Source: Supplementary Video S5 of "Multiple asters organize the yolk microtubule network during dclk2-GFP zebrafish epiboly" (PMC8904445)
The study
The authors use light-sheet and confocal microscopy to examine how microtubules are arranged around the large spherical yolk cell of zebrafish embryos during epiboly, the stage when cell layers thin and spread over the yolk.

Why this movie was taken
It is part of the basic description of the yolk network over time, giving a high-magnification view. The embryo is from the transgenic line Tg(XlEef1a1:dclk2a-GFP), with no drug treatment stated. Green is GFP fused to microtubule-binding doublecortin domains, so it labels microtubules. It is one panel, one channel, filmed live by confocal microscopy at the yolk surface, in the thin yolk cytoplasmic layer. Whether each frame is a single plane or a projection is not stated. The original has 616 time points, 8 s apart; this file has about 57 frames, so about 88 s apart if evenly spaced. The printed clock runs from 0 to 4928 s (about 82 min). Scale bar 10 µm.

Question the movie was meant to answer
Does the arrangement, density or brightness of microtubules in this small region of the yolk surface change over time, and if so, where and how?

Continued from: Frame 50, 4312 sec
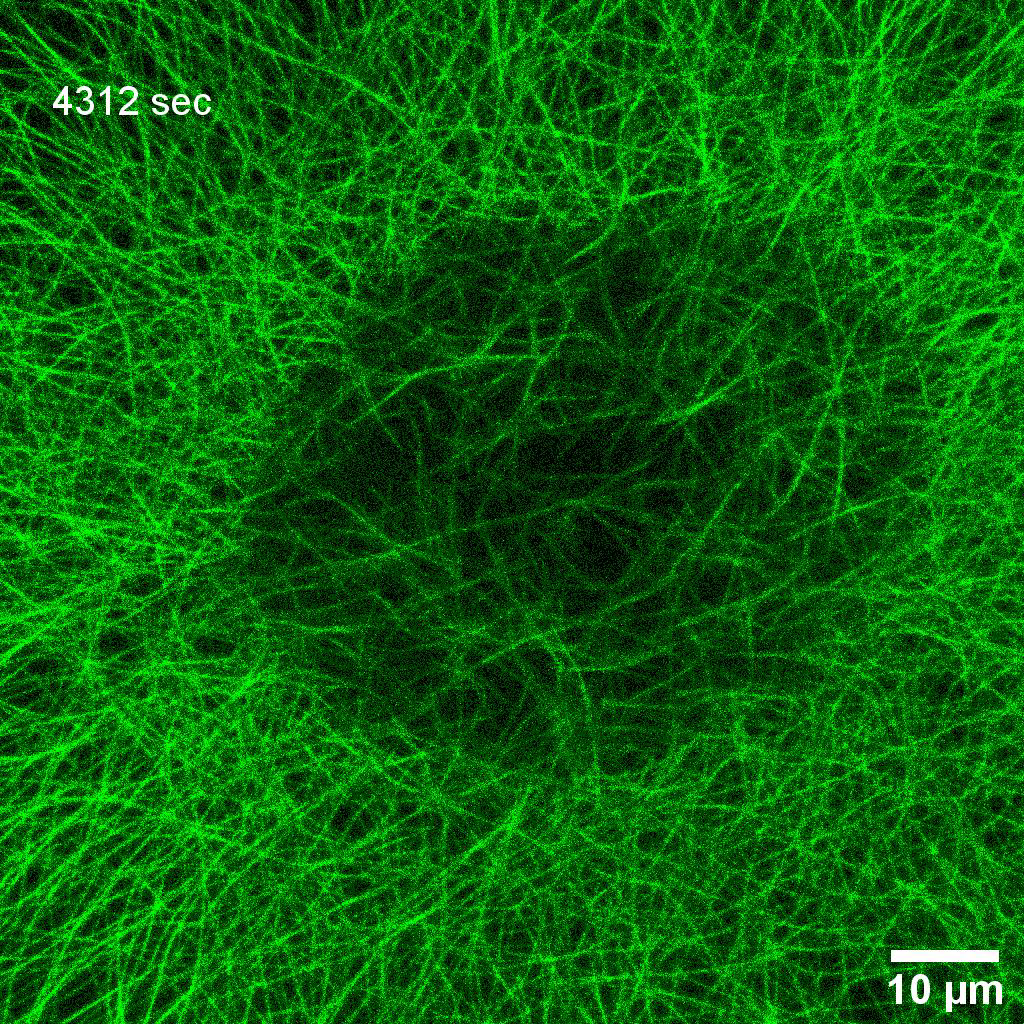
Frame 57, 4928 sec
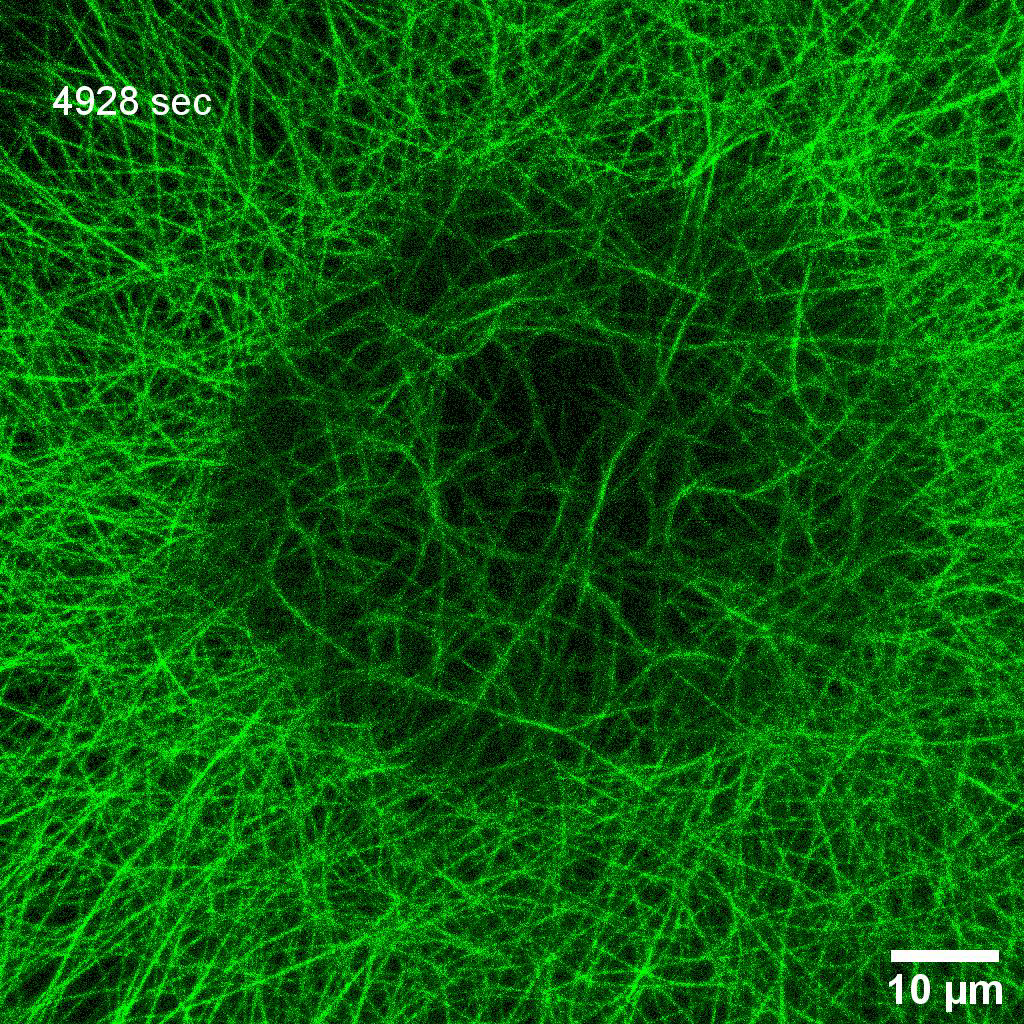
The yolk cell carries its sparse central patch to its widest extent, about 66 by 55 µm, but the middle no longer dims steadily. It recovers slightly to about 47% of the surround's brightness by 4576 s, then eases to 43%, so spreading and darkening are partly separate. Most of the surround stays dense, which makes general polymer loss or bleaching an unlikely cause, although the corner beyond the clock also fades by about 10%. The border between the clock and the former oval gap pauses from about 4400 to 4660 s, then advances roughly 3 µm.

Inside, microtubules form kinked strands around open pores. Strands meet at one junction at 4576 to 4664 s and at another about 5 µm away from 4752 s, each seen for only a few minutes, which suggests brief crosslinking or attachment. A sinuous central strand at the end may be a straighter one from 4840 s that buckled, but it could as easily be a different strand. Near the upper rim, parallel bundles now run across the border into the patch, so it is not a barrier.

Throughout the patch the pattern is renewed between samples, while many surround filaments now persist for two samples or more. The fast-changing sparse net and the slower dense one may be separate layers, with the dense layer sunk toward the yolk, but depth was not recorded here.

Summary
The zebrafish yolk cell keeps a dense, loosely radial cortical microtubule array while a sparse patch opens where that array points. Other work links yolk microtubules to epiboly (PMC12912265); this movie does not show that role.

At 0 s, outer filaments already tend to converge on a slightly dim, hazy middle. The middle becomes a clear dim patch by 1232 s (about 23 µm across), is about 38 µm at 2464 s and reaches roughly 66 by 55 µm at 4928 s. Its borders move unevenly, at about 0.1 to 0.3 µm per minute depending on direction. The middle falls from 88% to about 43% of the surround's brightness, with the steepest fall from 3696 to 4312 s. Diffuse signal is lost while resolved filaments keep their contrast, so kinked strands stand out around open pores. Inside, the pattern is renewed within 88 s; in the surround many filaments persist for two samples or so. The network therefore changes locally, without general polymer loss.

The authors' supplement describes the movie as the first steps of aster formation. In their companion cross-sections of one aster, the microtubule-rich cortex sinks more than 10 µm toward the yolk within about an hour while a fainter line bridges the pit.

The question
Largely answered for where and when. The visible arrangement, density and brightness change in the middle, as the frames at 1232, 2464, 3696 and 4928 s show. Most of the surround stays dense and keeps its radial trend, and only the corner beyond the clock fades noticeably (about 20% over the movie), so field-wide bleaching or depolymerization fits poorly.

How it happens is not settled here. Microtubules may be lost locally, or the dense layer may sink toward the yolk and leave a thin, fast-changing net in view. The companion cross-sections, the steady filament contrast and the sharp surround favor sinking. Without depth information in this movie, a true fall in polymer remains possible.

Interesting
First, the radial trend is present before the patch is distinct and does not strengthen as it opens. The array may set the site of the pit, for instance by pulling on it, but no compact organizing center is visible. I am confident of the order of events and only moderately of the link. Repeated z-stacks with a membrane marker, and laser cuts of radial filaments, would test it.

Second, filaments are exchanged much faster inside the patch than outside, even before it is distinct. This may reflect a separate superficial layer, weaker anchoring or stronger local motion; confidence in the difference is high. Imaging every 1 to 2 s with plus-end markers would separate growth from movement. A few strands and junctions recur inside for minutes, so some local crosslinking is possible.

Third, the reporter may help cause what it shows. Doublecortin domains nucleate and stabilize microtubules (PMC7726794), and the authors' supplement lists this line among the genetic conditions that can produce yolk asters. A low-expression or unrelated microtubule reporter is the essential control.

